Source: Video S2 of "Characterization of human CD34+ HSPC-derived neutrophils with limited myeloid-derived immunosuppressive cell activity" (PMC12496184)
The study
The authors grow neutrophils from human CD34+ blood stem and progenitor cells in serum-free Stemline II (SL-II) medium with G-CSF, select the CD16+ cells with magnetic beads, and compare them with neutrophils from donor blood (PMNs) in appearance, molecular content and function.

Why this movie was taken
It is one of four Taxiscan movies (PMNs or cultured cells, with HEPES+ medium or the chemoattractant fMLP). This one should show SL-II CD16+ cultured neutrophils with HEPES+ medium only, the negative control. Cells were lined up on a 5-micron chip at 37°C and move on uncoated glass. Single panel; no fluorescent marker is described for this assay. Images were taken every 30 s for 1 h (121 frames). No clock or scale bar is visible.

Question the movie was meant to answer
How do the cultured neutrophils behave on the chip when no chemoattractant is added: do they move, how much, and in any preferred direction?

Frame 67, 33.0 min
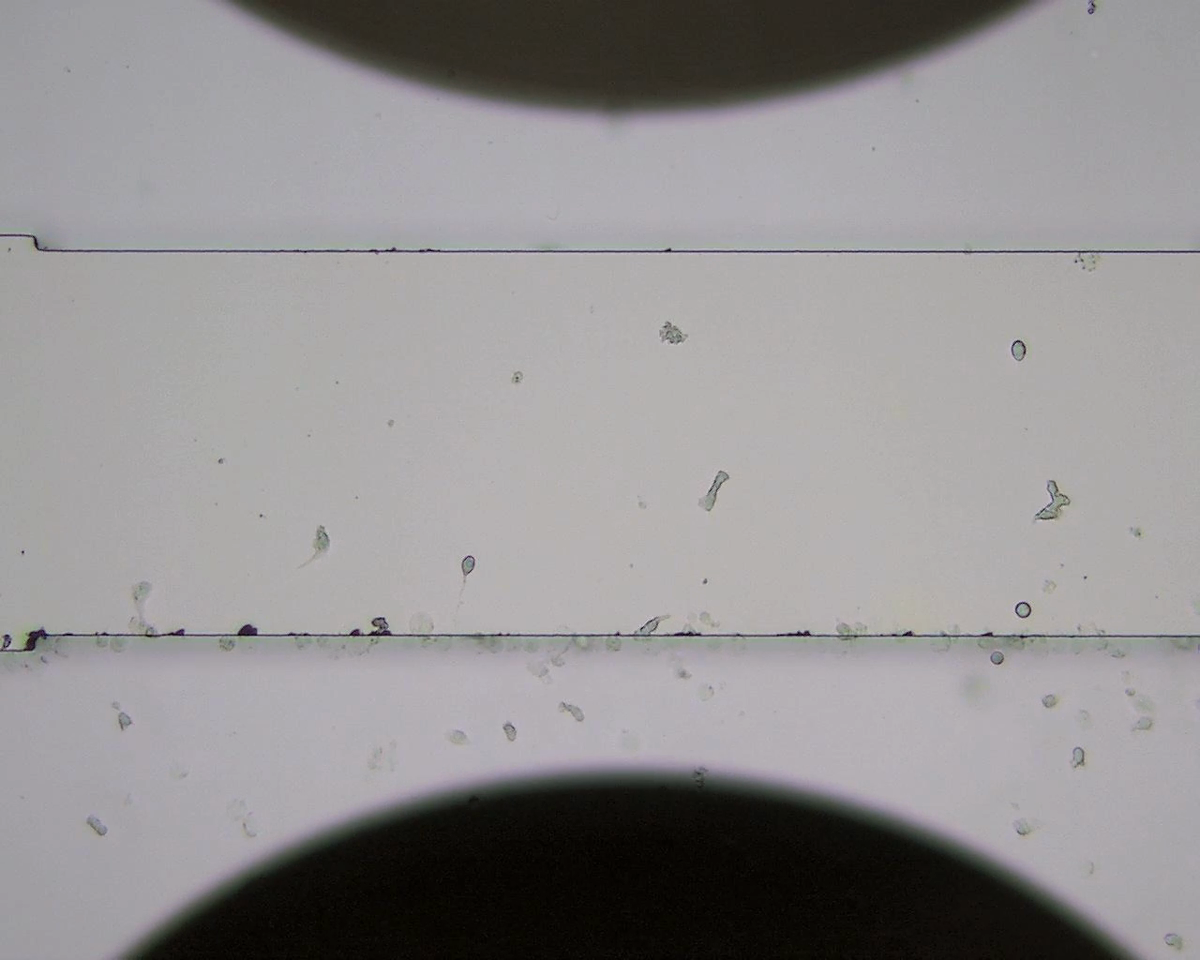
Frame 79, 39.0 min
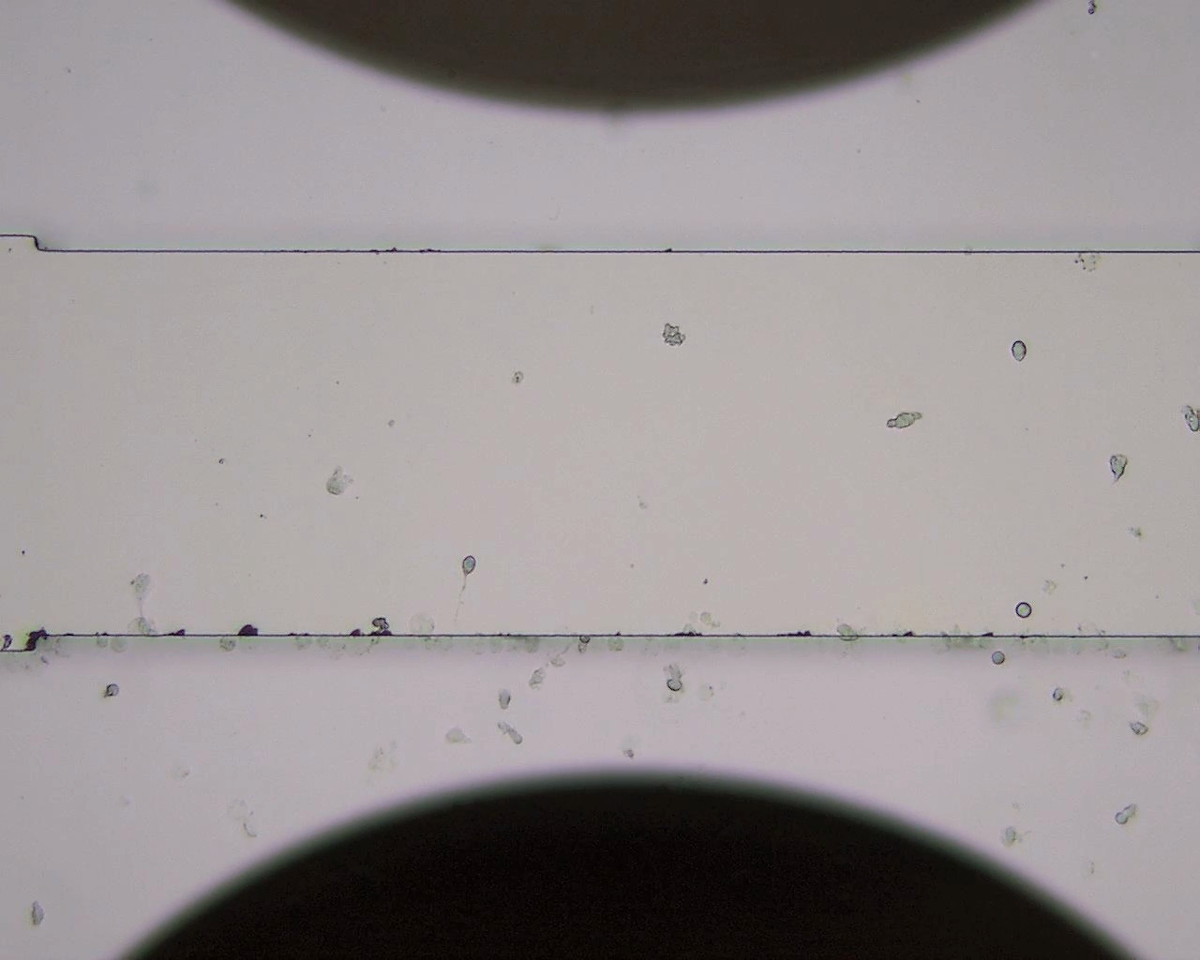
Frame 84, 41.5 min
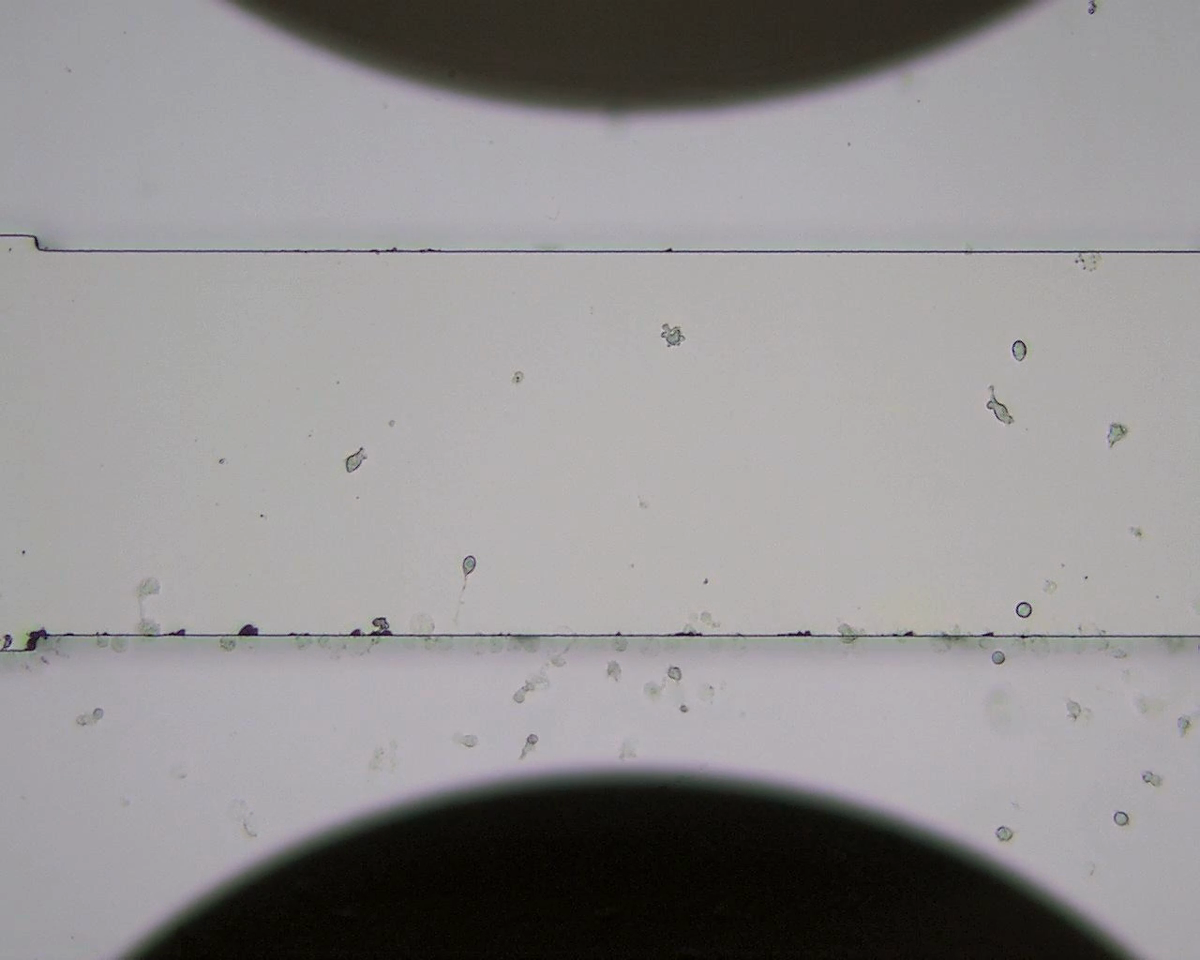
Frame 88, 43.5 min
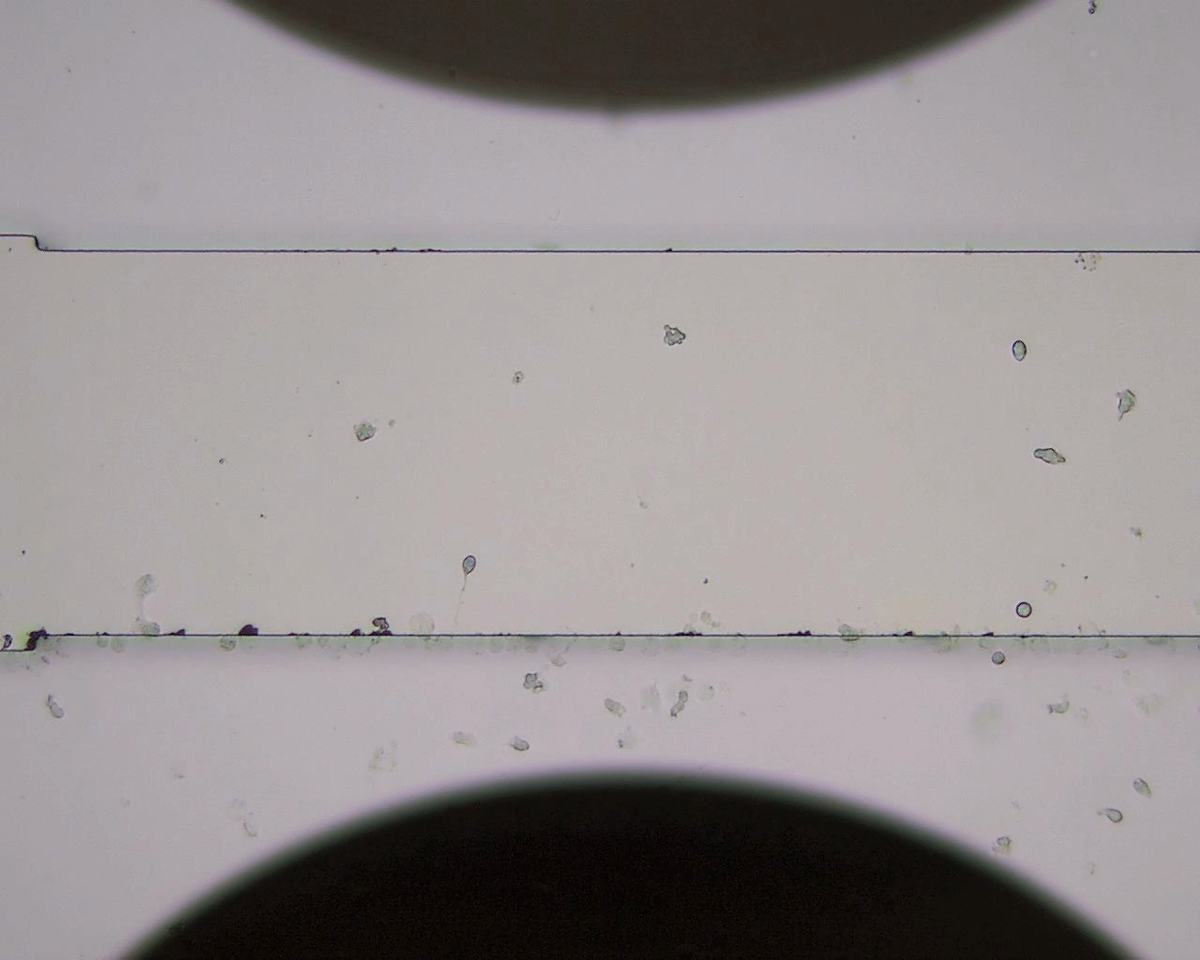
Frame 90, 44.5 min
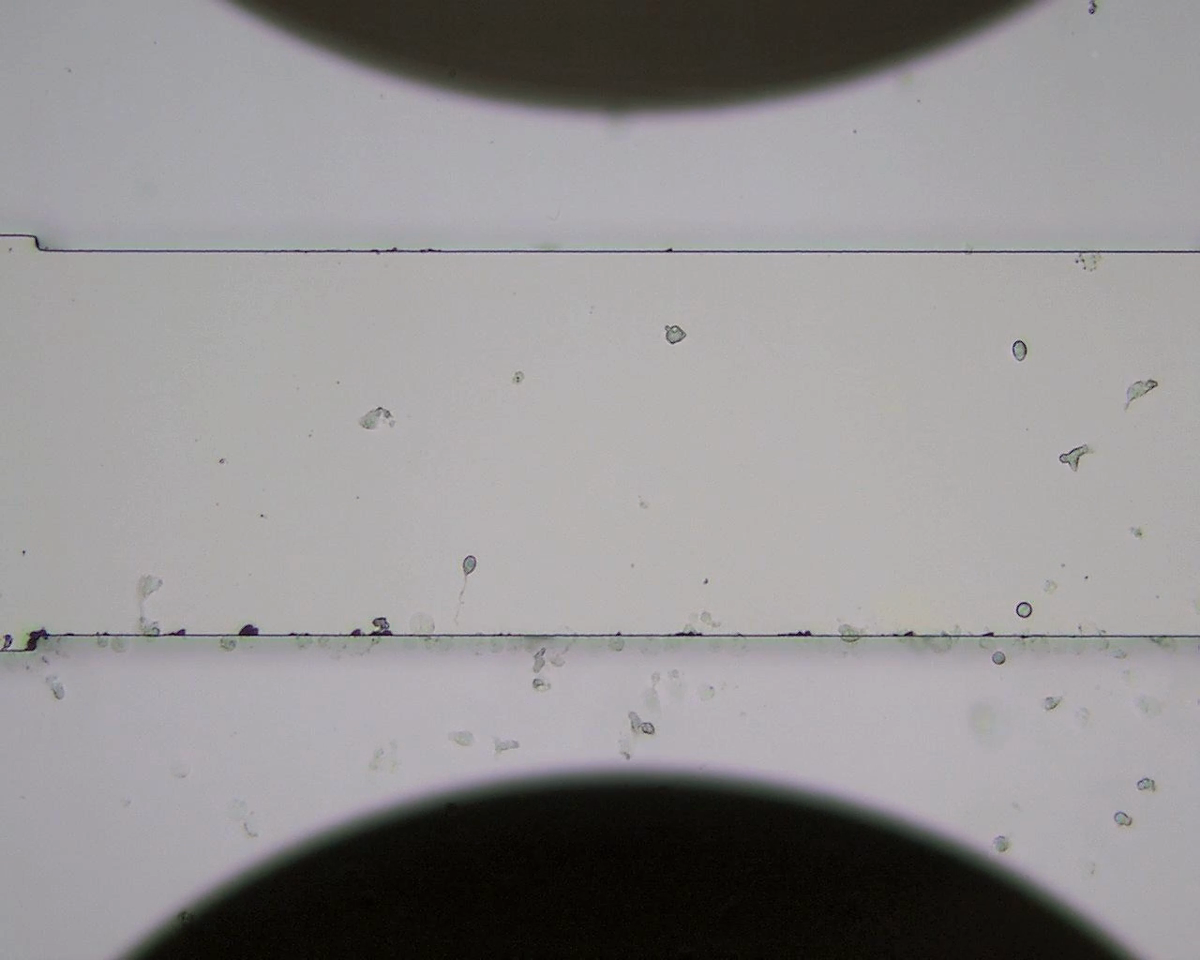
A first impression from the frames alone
A slow cell keeps a nearly straight net course across the terrace for about 25 min although its shape keeps reorienting. Seen: after about 30 min near the edge with little progress, this cell moves almost directly to the far edge by about 56 min with only small net sideways drift. On the way it compacts, lobes and swings its axis repeatedly. The faster runner bends sideways and splits its front. Known: faster migrating cells usually tend to be more persistent. Inference: this slow, straight path suggests directional memory outlasting individual fronts, an internal polarity marker, contact guidance, or a weak cue. If the condition really is the negative control, the last would be unexpected. One cell cannot separate these from chance.

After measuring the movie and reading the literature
A wandering cultured neutrophil briefly walked straight
One cultured neutrophil, probably with no added attractant, crept about for half an hour, then sped up and walked almost straight across the chip; the fastest neighbour walked an equal distance even straighter in another direction, so ordinary persistent wandering is the likeliest account.

What could not be tested comes first: the condition is inferred from file order, there is no replicate of it, and no polarity marker was imaged. The cause of this run is therefore untested.

A neutrophil crawling without a target normally keeps its direction for some minutes, because front and rear stay distinct while individual protrusions come and go. Does one cell here do more than that?

The run is real. After drift removal the cell was followed from frame 10 to 112. For the first half hour it crept near the loading edge at about 6 px/min, straightness 0.53. From frame 64 to 109 it covered about 270 px with straightness 0.91 and strayed at most 28 px from its chord. Stationary neighbours did not move.

Two parts of the description fail. Its straight phase is its fast phase, 12-15 px/min against 4-9 before. And the fast sideways runner is not more tortuous: over equal distance its best stretch scores 0.98, this cell 0.93, second of five long tracks (checked by eye). Lobes do form and vanish, but at 33 elongated time points the axis lay a median 13 degrees from motion.

Is it straighter than chance? The tests disagree. At fixed time it is the straightest of six tracks, and a walk with independent turns seldom matches it (about 1% for any of five cells). That walk, however, also underpredicts how straight the neighbours are. Reassembling blocks of the neighbours' own turns gives such a window in 6% of tracks, and in at least one of five tracks 27% of the time. That estimate rests on few cells and includes the straight runner. For a run picked because it was straight, this is not remarkable.

Across the other movies, equally straight equal-path runs occurred in 6 of 9 tracks in the presumed donor-cell fMLP movie, but in 0 of 3 and 0 of 2 in the other two. So a weak cue is not excluded. Against it, neighbours here ran left, right, up and back, not in a band, and net upward movement occurs in all four movies because cells start at the bottom edge.

The paper reports more spontaneous motility in these cells, with population plots only. Persistence outlasting single pseudopods is published for human neutrophils. Seen: one cell's late switch to a faster, straight walk. Inferred: ordinary front-rear polarity. No new memory is needed, and one cell could not establish one.

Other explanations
1. Weak gradient or residual fMLP, about 15%. For: 76% of 2-min steps go up; runs this straight are frequent only in the presumed PMN + fMLP movie (6 of 9 tracks). Against: 70-77% up in all four movies, expected when cells start at the bottom edge; 7 legs in this movie headed 85, 160, 100, -90, 14, 52 and 74 degrees (target 74), so 5 of 7 were within 45 degrees of up and 2 sideways or down beyond that set (160, 14, -90 are the three outside it when 52 and 85 are counted as up: strictly 4 of 7 up). No synchronous band as in mmc9. The condition label is itself inferred; not excluded.
2. Long-lived polarity memory beyond ordinary persistence, about 8%. For: heading persists about 20 min while lobes change. Against: not clearly straighter than cohort; no marker; untested.
3. Contact guidance or a trail, about 5%. For: cells leave threads elsewhere. Against: no earlier tracked cell used this route; a speck met near frame 90 did not redirect it. Invisible surface texture untested.
4. Flow, drift or tracking error, about 2%. Against: checks.

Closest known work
Nearest: PMC7877599 (opened): amoeboid cells, including human neutrophils, keep direction through a polarity-axis memory plus ordered pseudopods (about 13 pseudopods for neutrophils). Same: direction outlasts single fronts. Differs: pseudopod-level, mechanism worked out in Dictyostelium, memory of minutes, not cultured CD34-derived cells.
PMC7725310 (opened): pseudopod kinetics in neutrophils and others; polarised cells persist without a fixed direction.
PMC9054779 (opened): HL-60-derived cells without gradient have direction autocorrelation, with persistence length held constant as temperature changes speed. Differs: cell line.
PMC8595366 (opened): the rear of strongly polarised HL60 cells is refractory through RhoA/myosin II; cites Prentice-Mott 2016 (not opened; not found).
PMC3115979 (opened): mouse neutrophils in EZ-Taxiscan, vector plots at a 50-um horizon.
PMC2668753, PMC3310873: abstracts only, Dictyostelium.
Left as new: only the example in CD34-derived neutrophils, one cell.

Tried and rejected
Independent-turn walk: came out against chance, but underpredicts the comparison cells; equal-path comparison and block bootstrap added. Fixed-time windows: favour the target, but fast cells leave the field first. Far-edge bias: similar in all four movies, uninformative. Speed-straightness correlation: not significant in main, absent in mmc10. Left-right zig-zag in target: alternation 0.50, lag-1 correlation -0.26 over 21 turns, not convincing. No micron scale used, as no scale bar. Automatic linking breaks tracks in crowded mmc7 and mmc10.

